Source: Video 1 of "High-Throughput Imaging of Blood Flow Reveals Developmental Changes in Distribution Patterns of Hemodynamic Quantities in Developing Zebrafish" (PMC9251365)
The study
The authors film red blood cells in whole living zebrafish from 2 to 6 days post-fertilization (dpf), up to 50 fish per session. They track the cells to estimate flow speed, vessel diameter, hematocrit and wall shear stress in the trunk vessels.

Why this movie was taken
It is the representative recording for 2 dpf (fish 28), with no experimental treatment. The fish is anaesthetised with tricaine, kept in phenylthiourea to block pigment, and mounted on its side in agarose. Red blood cells carry dsRed (gata1:dsRed); vessel walls are not shown. The hot colours (black, red, yellow, white) appear to show brightness, though the paper does not explain them. Single panel, fluorescence stereomicroscope, depths superimposed in one 2D image. Head left, tail right, dorsal up. Trunk vessels studied: dorsal aorta/caudal artery, cardinal/caudal vein, intersegmental vessels, and the dorsal longitudinal anastomotic vessel along the back. Recorded at 180 frames per second for 1,000 frames (about 5.6 s), played in real time; this file has 167 frames. No scale bar or clock.

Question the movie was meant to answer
How do red blood cells move through the different vessels at 2 dpf, over time and along the body?

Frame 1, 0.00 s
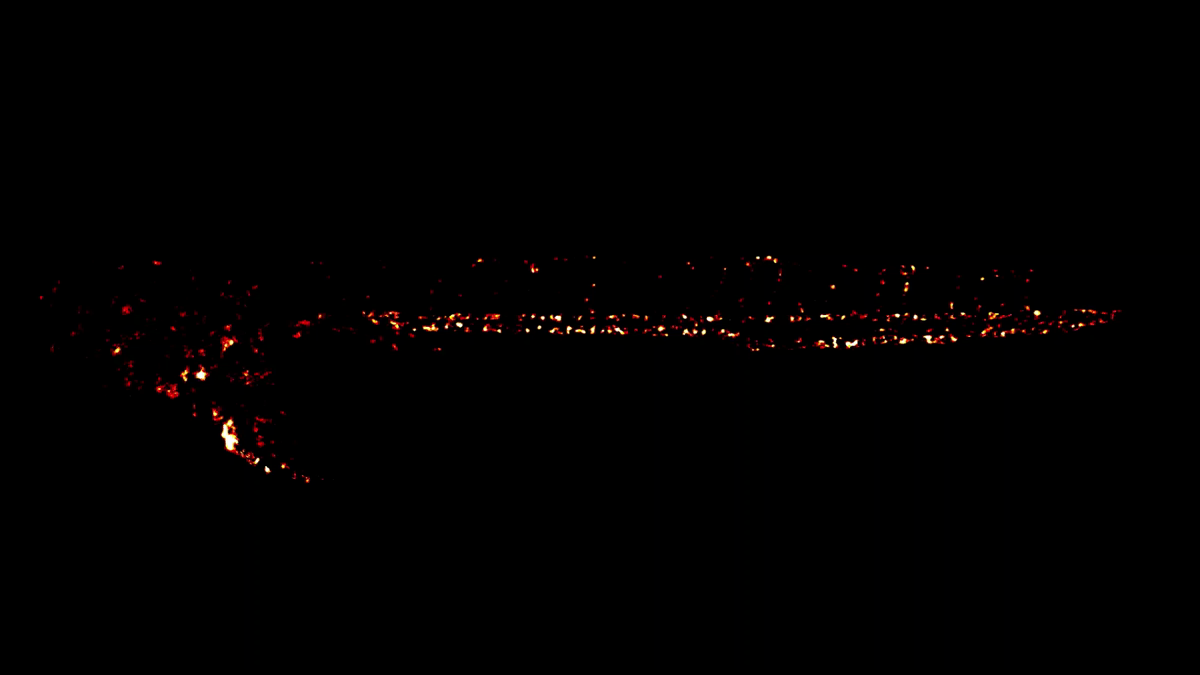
At 2 dpf, the zebrafish runs a simple closed circuit: a two-chambered heart pumps nucleated, primitive red cells through the head and down the dorsal aorta, which continues into the tail as the caudal artery. Blood turns back near the tail tip into the caudal and cardinal veins, then returns to the heart through the common cardinal veins over the yolk. Intersegmental vessels between the somites join the main trunk vessels to the dorsal anastomotic vessel. The dsRed-labelled cells serve as natural flow tracers, and the recording asks how each heartbeat's push reaches vessels of different type and distance from the heart.

The circuit is already filled with red cells along its length. Two near-parallel trains, the aorta above and the vein below, converge toward the tail tip, with many cells still separately resolved, suggesting a modest hematocrit. Intersegmental and dorsal vessels hold only scattered cells, so these branches probably receive few of them at any instant. The brightest mass, below the head, is probably blood pooled in the heart or its venous inlet, since a string of cells along the yolk edge leads to it; superimposed depths prevent naming the chamber. One frame cannot show speed, direction or heartbeat phase.

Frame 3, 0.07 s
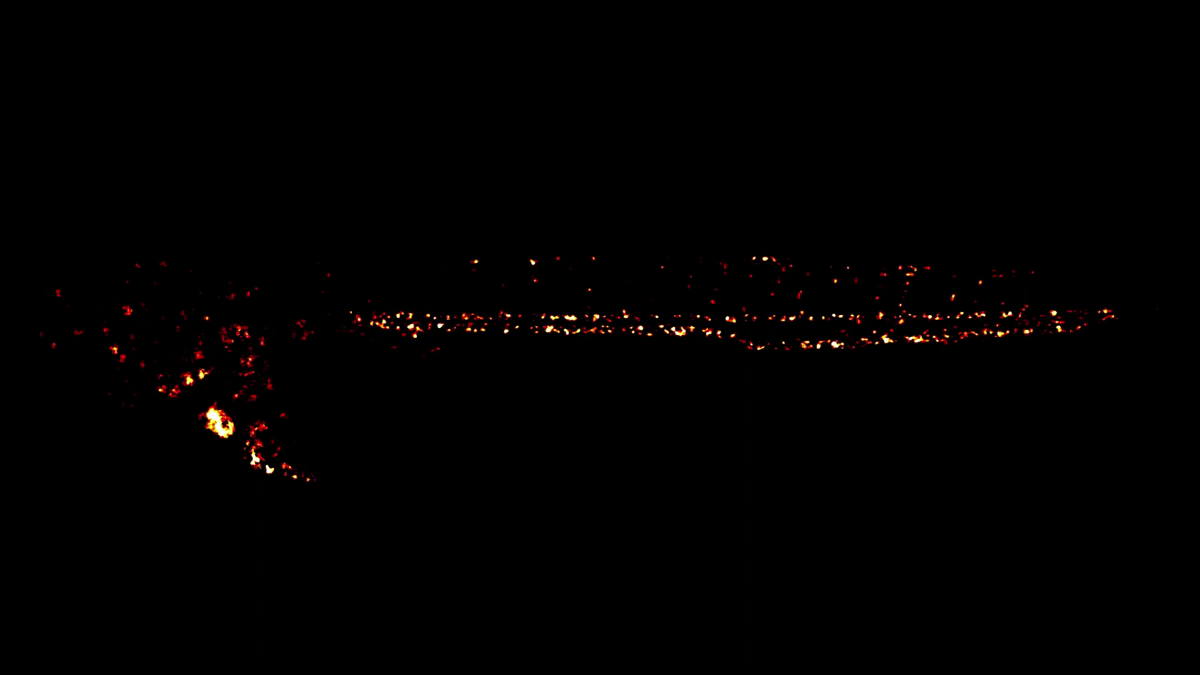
The atrium is contracting and gathering its red cells just before they cross into the ventricle. The dsRed-positive pool, drawn out and joined to the yolk-edge stream at the start, first extends headward and then rounds into a compact mass that is still mainly atrial, since few cells yet lie headward of it. A gap opens behind it while red cells collect at the venous inlet, as expected if the contracting atrium briefly holds back inflow. This supports the earlier reading that the bright mass is blood in or entering the heart. Without labelled walls, the chamber remains an inference.

Downstream, the aorta is running down after an earlier pulse. Its cells still move tailward, but their steps shorten from about a quarter to a fifth of a somite length per 0.03 s (somite length judged from intersegmental vessel spacing). Venous cells move headward in steps of similar size. Several cells in the dorsal vessel and upper intersegmental branches barely move; one creeps dorsally. Flow in these branches is therefore slow at this moment, perhaps because narrow channels resist it or, more simply, because pressure is between pulses.

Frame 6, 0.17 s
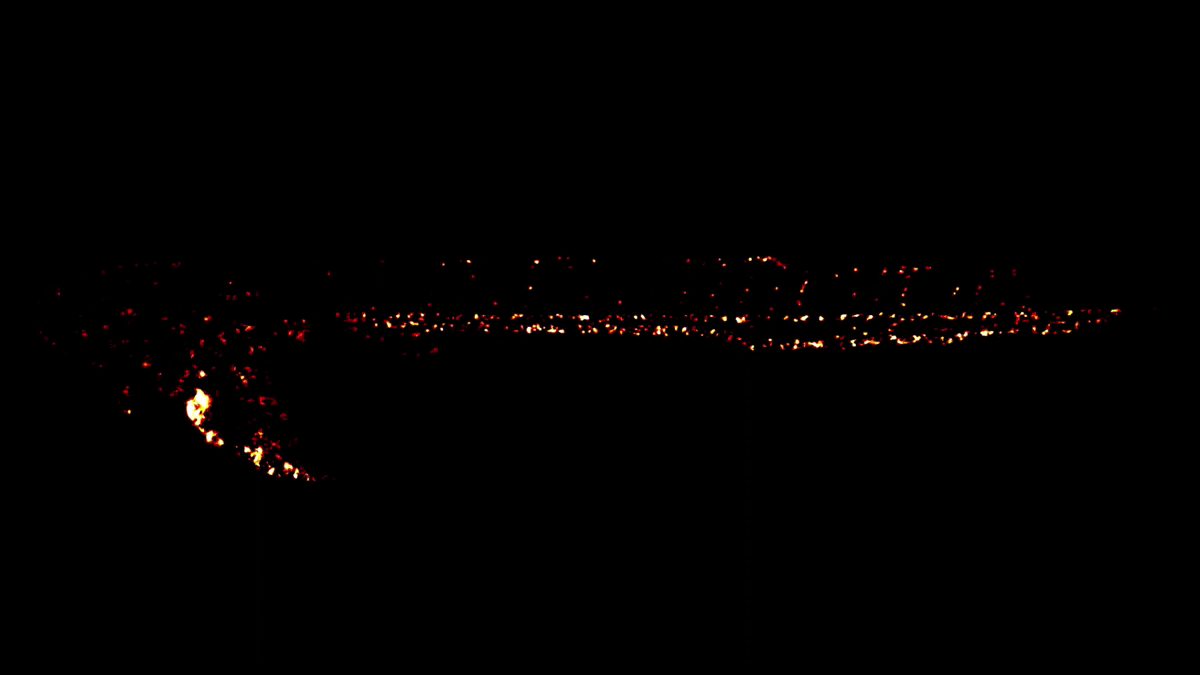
The heart now fills its ventricle, and the two chambers become distinguishable. Red cells divide into a crescent on the headward side and a compact mass behind it. By 0.13 s most lie in the headward mass, with a thin trail behind. Atrial contraction driving blood through the atrioventricular canal best explains this rapid, one-way transfer, with the compact mass of 0.07 s as its source. The change slows after 0.13 s, and the trailing cells could be residual blood or the start of atrial refilling.

Several cells just beyond the heart, probably in the outflow region, hardly move during the transfer, suggesting that the ventricle is not yet ejecting strongly. Downstream, aortic cells creep tailward in shrinking steps, down to about a tenth of a somite length per 0.03 s, while venous cells keep drifting headward about twice as fast. This fits arterial flow decaying between ventricular beats, with the venous return less strongly pulsed. Aortic flow does not stop or reverse, so stored arterial pressure probably keeps it moving. Cells in the intersegmental and dorsal vessels move only slowly.

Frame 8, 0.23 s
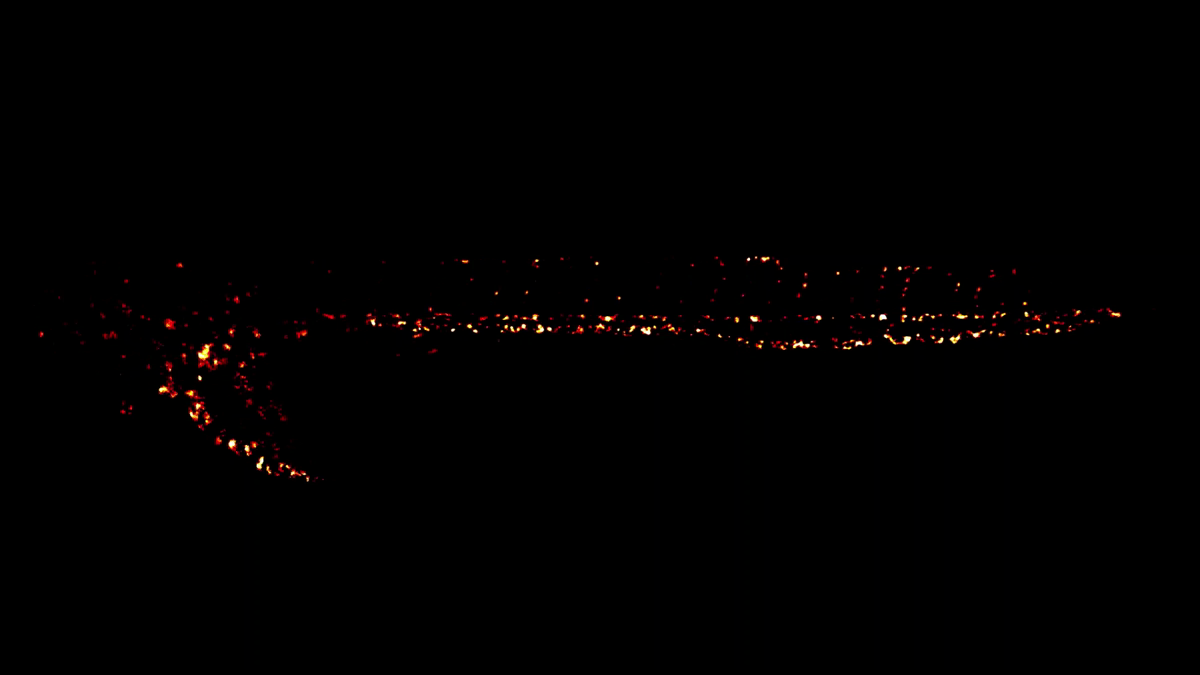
The ventricle is now ejecting, the systole that the near-still outflow cells at 0.17 s suggested was about to begin. Its compact red-cell mass breaks up by 0.20 s and is largely dispersed by 0.23 s, while cells spread headward, probably through the outflow tract, and a new cluster gathers dorsally, perhaps in the aortic arches. Most cells leave headward, but a few left behind slip a short way back toward the venous end by 0.23 s. The relaxing atrium may be carrying residual blood, or there may be slight regurgitation, which is normal in zebrafish at 48 hpf before valves form [PMC2773122]. The gap behind the trailing cells fills with dsRed-positive cells, so the atrium is probably refilling as the ventricle empties.

The aorta responds within this interval. Its cells barely advance up to 0.20 s, then those in the anterior trunk jump about half a somite length tailward by 0.23 s, while those far down the tail move less than half as far. This fits a pressure pulse that arrives later or weaker with distance. Cells in the intersegmental and dorsal vessels still shift only slightly, so the pulse has not yet visibly accelerated them.

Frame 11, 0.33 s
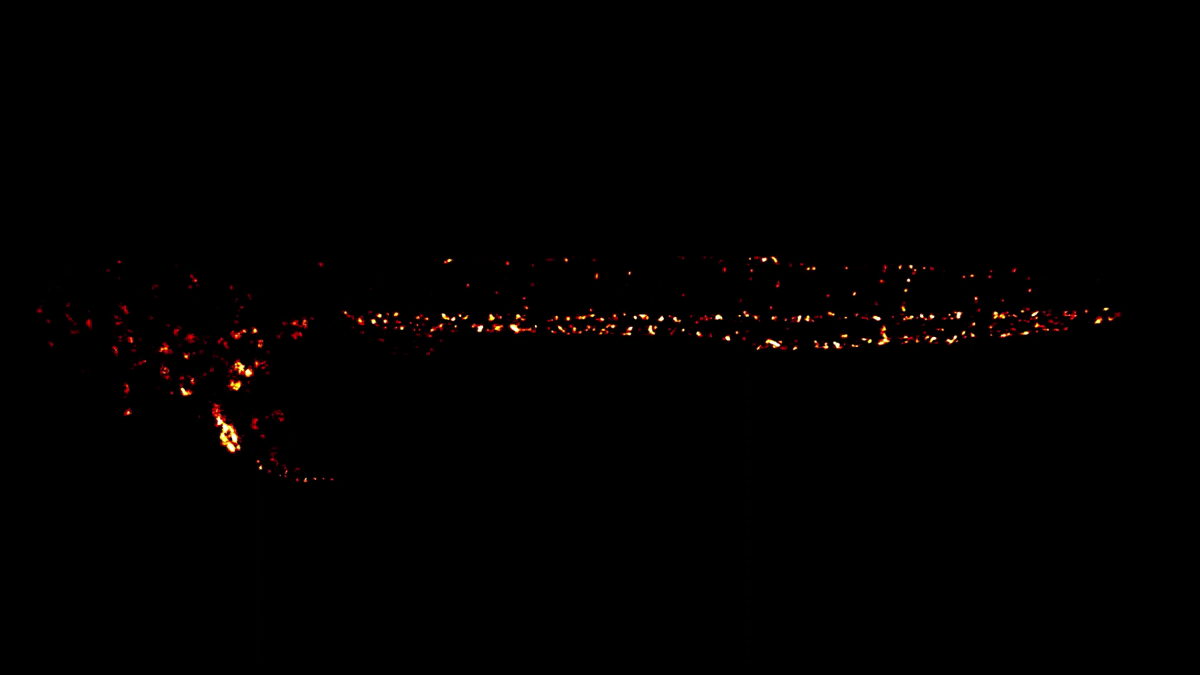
The heart is completing ventricular ejection while its atrium refills. The last ventricular cluster thins by 0.27 s and is gone by 0.30 s. Upstream, red cells leave the yolk-edge stream and gather into an elongated mass that brightens to 0.33 s, probably in the atrium. The stream is left sparse, as if the relaxing atrium takes in blood faster than the veins replace it. A faint headward extension may mark renewed atrioventricular transfer.

Systole peaks and begins to fade in the trunk. Anterior aortic cells leap about three quarters of a somite length per 0.03 s between 0.23 and 0.30 s, seven to eight times their pre-ejection step, and are already slowing by 0.33 s. In the caudal artery the surge is clearest at 0.27-0.30 s and about two thirds as large, so the pulse weakens, and probably lags, down the tail. The small branches respond too. In neighbouring mid-trunk intersegmental vessels, one red cell climbs dorsally while another descends, both with lengthening steps; a more caudal cell also descends. These opposite directions suggest arterial and venous intersegmental vessels, linked dorsally. In the dorsal vessel, one cell drifts steadily headward while another stays nearly still, so flow there remains uneven.

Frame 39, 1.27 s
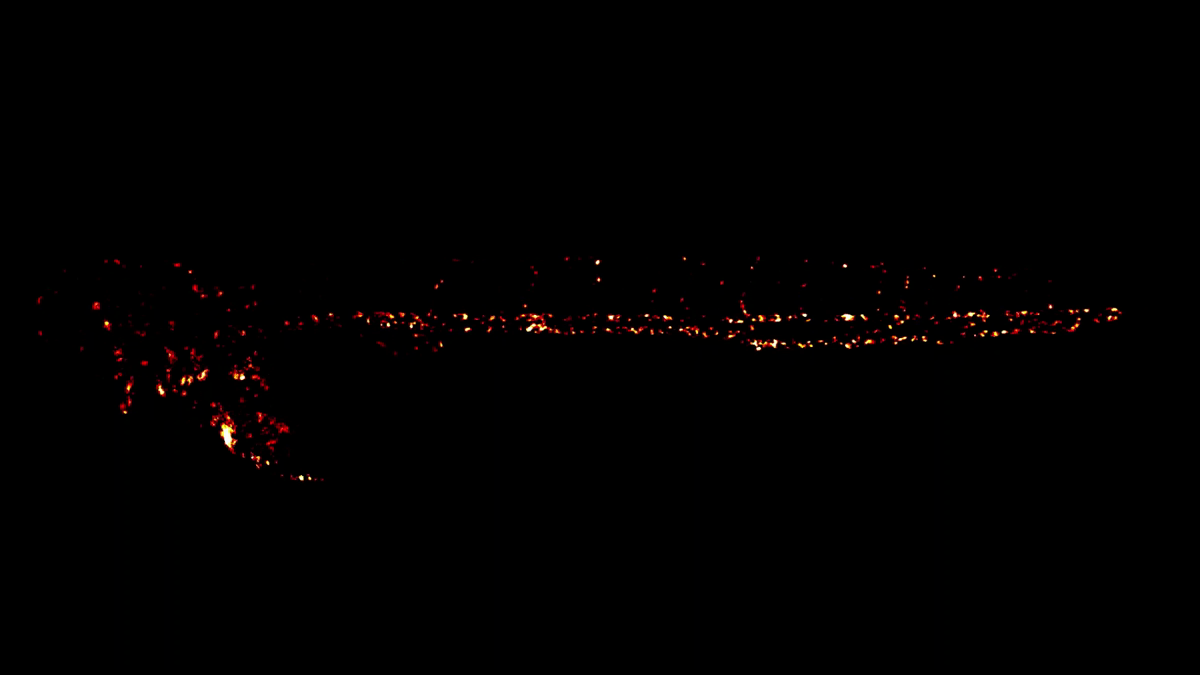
The heart has settled into a repeating beat, and this cycle confirms the pumping sequence pieced together earlier. The return of similar filling states suggests about three beats per second. Red cells first gather in the presumed atrium, with a smaller group already headward of it by 0.94-1.00 s; this supports early atrioventricular transfer before the main atrial push. By 1.07 s the mass shifts headward and a gap opens behind it, while cells crowd the venous inlet, probably because the contracting atrium blocks inflow. The ventricle holds a full crescent at 1.10-1.14 s, empties mostly by 1.20 s, and cells cluster beyond the heart by 1.24 s as the atrium refills. The ventricle thus fills at least as fast as it empties, whereas the atrium refills more slowly.

Each ejection drives one surge down the aorta. Anterior aortic cells creep about a tenth of a somite length per 0.03 s at 1.12 s and leap about a whole one at 1.22 s; in the tail the surge is smaller and about one frame later. Venous cells keep moving headward throughout, only gently quickening. Many intersegmental cells also speed up after ejection, roughly two- to fourfold, yet one dorsal-vessel cell barely moves, so the push reaches the branches unevenly.

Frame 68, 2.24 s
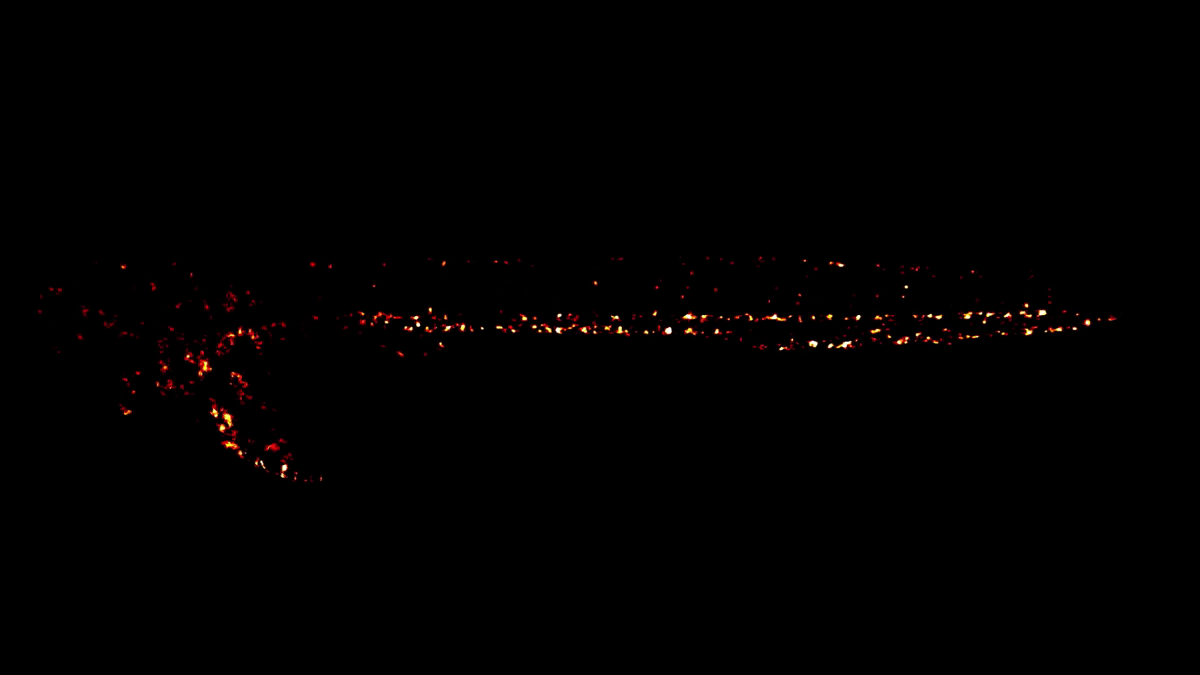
The heart keeps a steady rhythm, repeating the same filling and emptying sequence with no visible change in state. A full ventricle at about 2.07-2.11 s, against 1.10-1.14 s before, fits three beats of roughly 0.32 s each, supporting the earlier estimate of about three per second. This cycle also shows the atrioventricular transfer clearly: at 2.04 s red cells occupy a headward crescent and a separate compact mass behind it, and by 2.07 s the rear mass has largely joined the crescent, probably pushed through the canal by the contracting atrium. Meanwhile, cells crowd the venous inlet. A narrow extension at 2.11 s probably marks early ejection; the ventricle thins by 2.14 s, and cells then form an arc toward the anterior aorta, likely through the aortic arches, while the atrium refills.

The aorta and vein remain similarly populated, so red cells are not building up on either side. Several dorsal and intersegmental cells barely move through ventricular filling into early ejection, but aortic cells are slow then too. Once the aorta surges at 2.16-2.22 s, many intersegmental cells also speed up, about two- to threefold in this interval, so these branches share the pulse, strongly damped.

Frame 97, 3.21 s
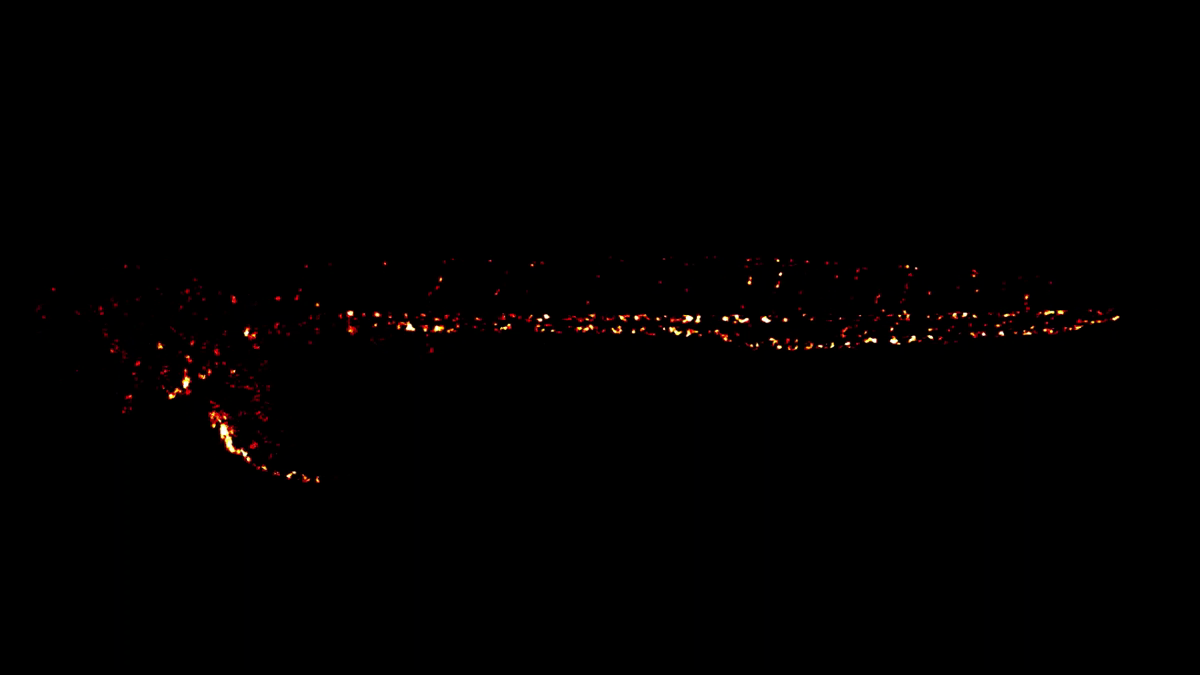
The heart keeps its rhythm, but one beat carries markedly fewer red cells. At 2.37-2.41 s the ventricular crescent is thin, with roughly 30% less dsRed signal than in a typical beat. Cells then linger at the venous inlet instead of clearing, and the inlet is at its densest at 2.71 s, before the ventricle fills well again at 3.01-3.04 s. Beat timing is unchanged and the aortic surge at 2.46-2.56 s is not clearly weaker, so the heart probably pumped blood poor in red cells rather than missing a stroke.

The following cycle is typical, about 0.33 s long. At 2.91 s a small cluster lies headward of the compact atrial mass, showing early ventricular filling before the main atrial push. The full ventricle sends out a narrow extension at 3.08 s and is largely empty by 3.14 s, as inlet cells move into the atrial region; slight backflow through the immature atrioventricular canal cannot be excluded.

A few mid-tail intersegmental vessels hold short files of cells where fewer lay at 2.24 s, probably by chance entry. The most crowded caudal one, however, has carried two or three cells at most times, both climbing and descending, so it is probably a superimposed, well-fed arterial-venous pair.

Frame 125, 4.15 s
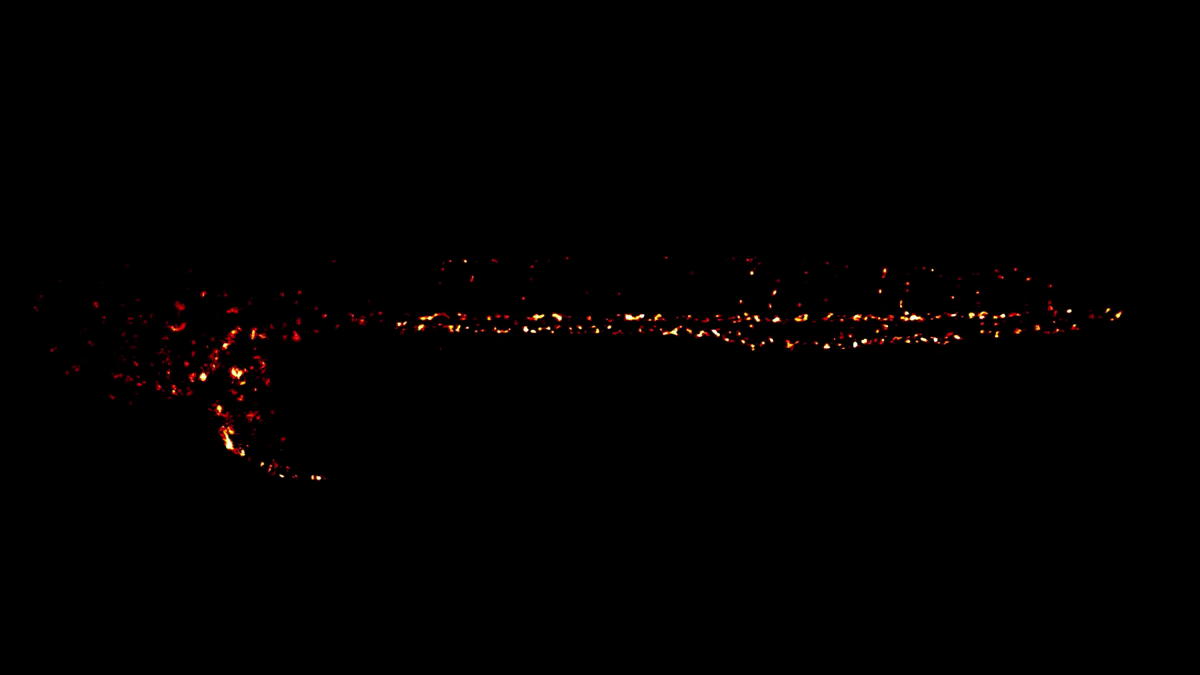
The heart keeps the same rhythm and filling sequence: the ventricle is full again at 4.01 s, about three beats of 0.33 s after the full state near 3.01-3.04 s. This beat shows how brief the main atrial push is. At 3.95 s most red cells still form a compact atrial mass with only a thin ventricular crescent ahead of it; by 3.98 s most have crossed. The ventricle is largely empty by 4.08-4.11 s, so transfer takes about a quarter of the beat and ejection nearer a third, while the atrium refills more slowly, starting during ejection.

While the atrium contracts, cells crowd the yolk-edge inlet; that stream then thins as an elongated atrial mass re-forms by 4.11-4.15 s.

The aorta and vein remain similarly populated. Two mid-tail intersegmental vessels still hold two or three cells each, and more caudal vessels now carry several. Loads shift between individual branches while their total stays nearly constant, supporting chance entry into most of them rather than a lasting rise in flow; the most crowded caudal vessel is an exception, being well filled again.

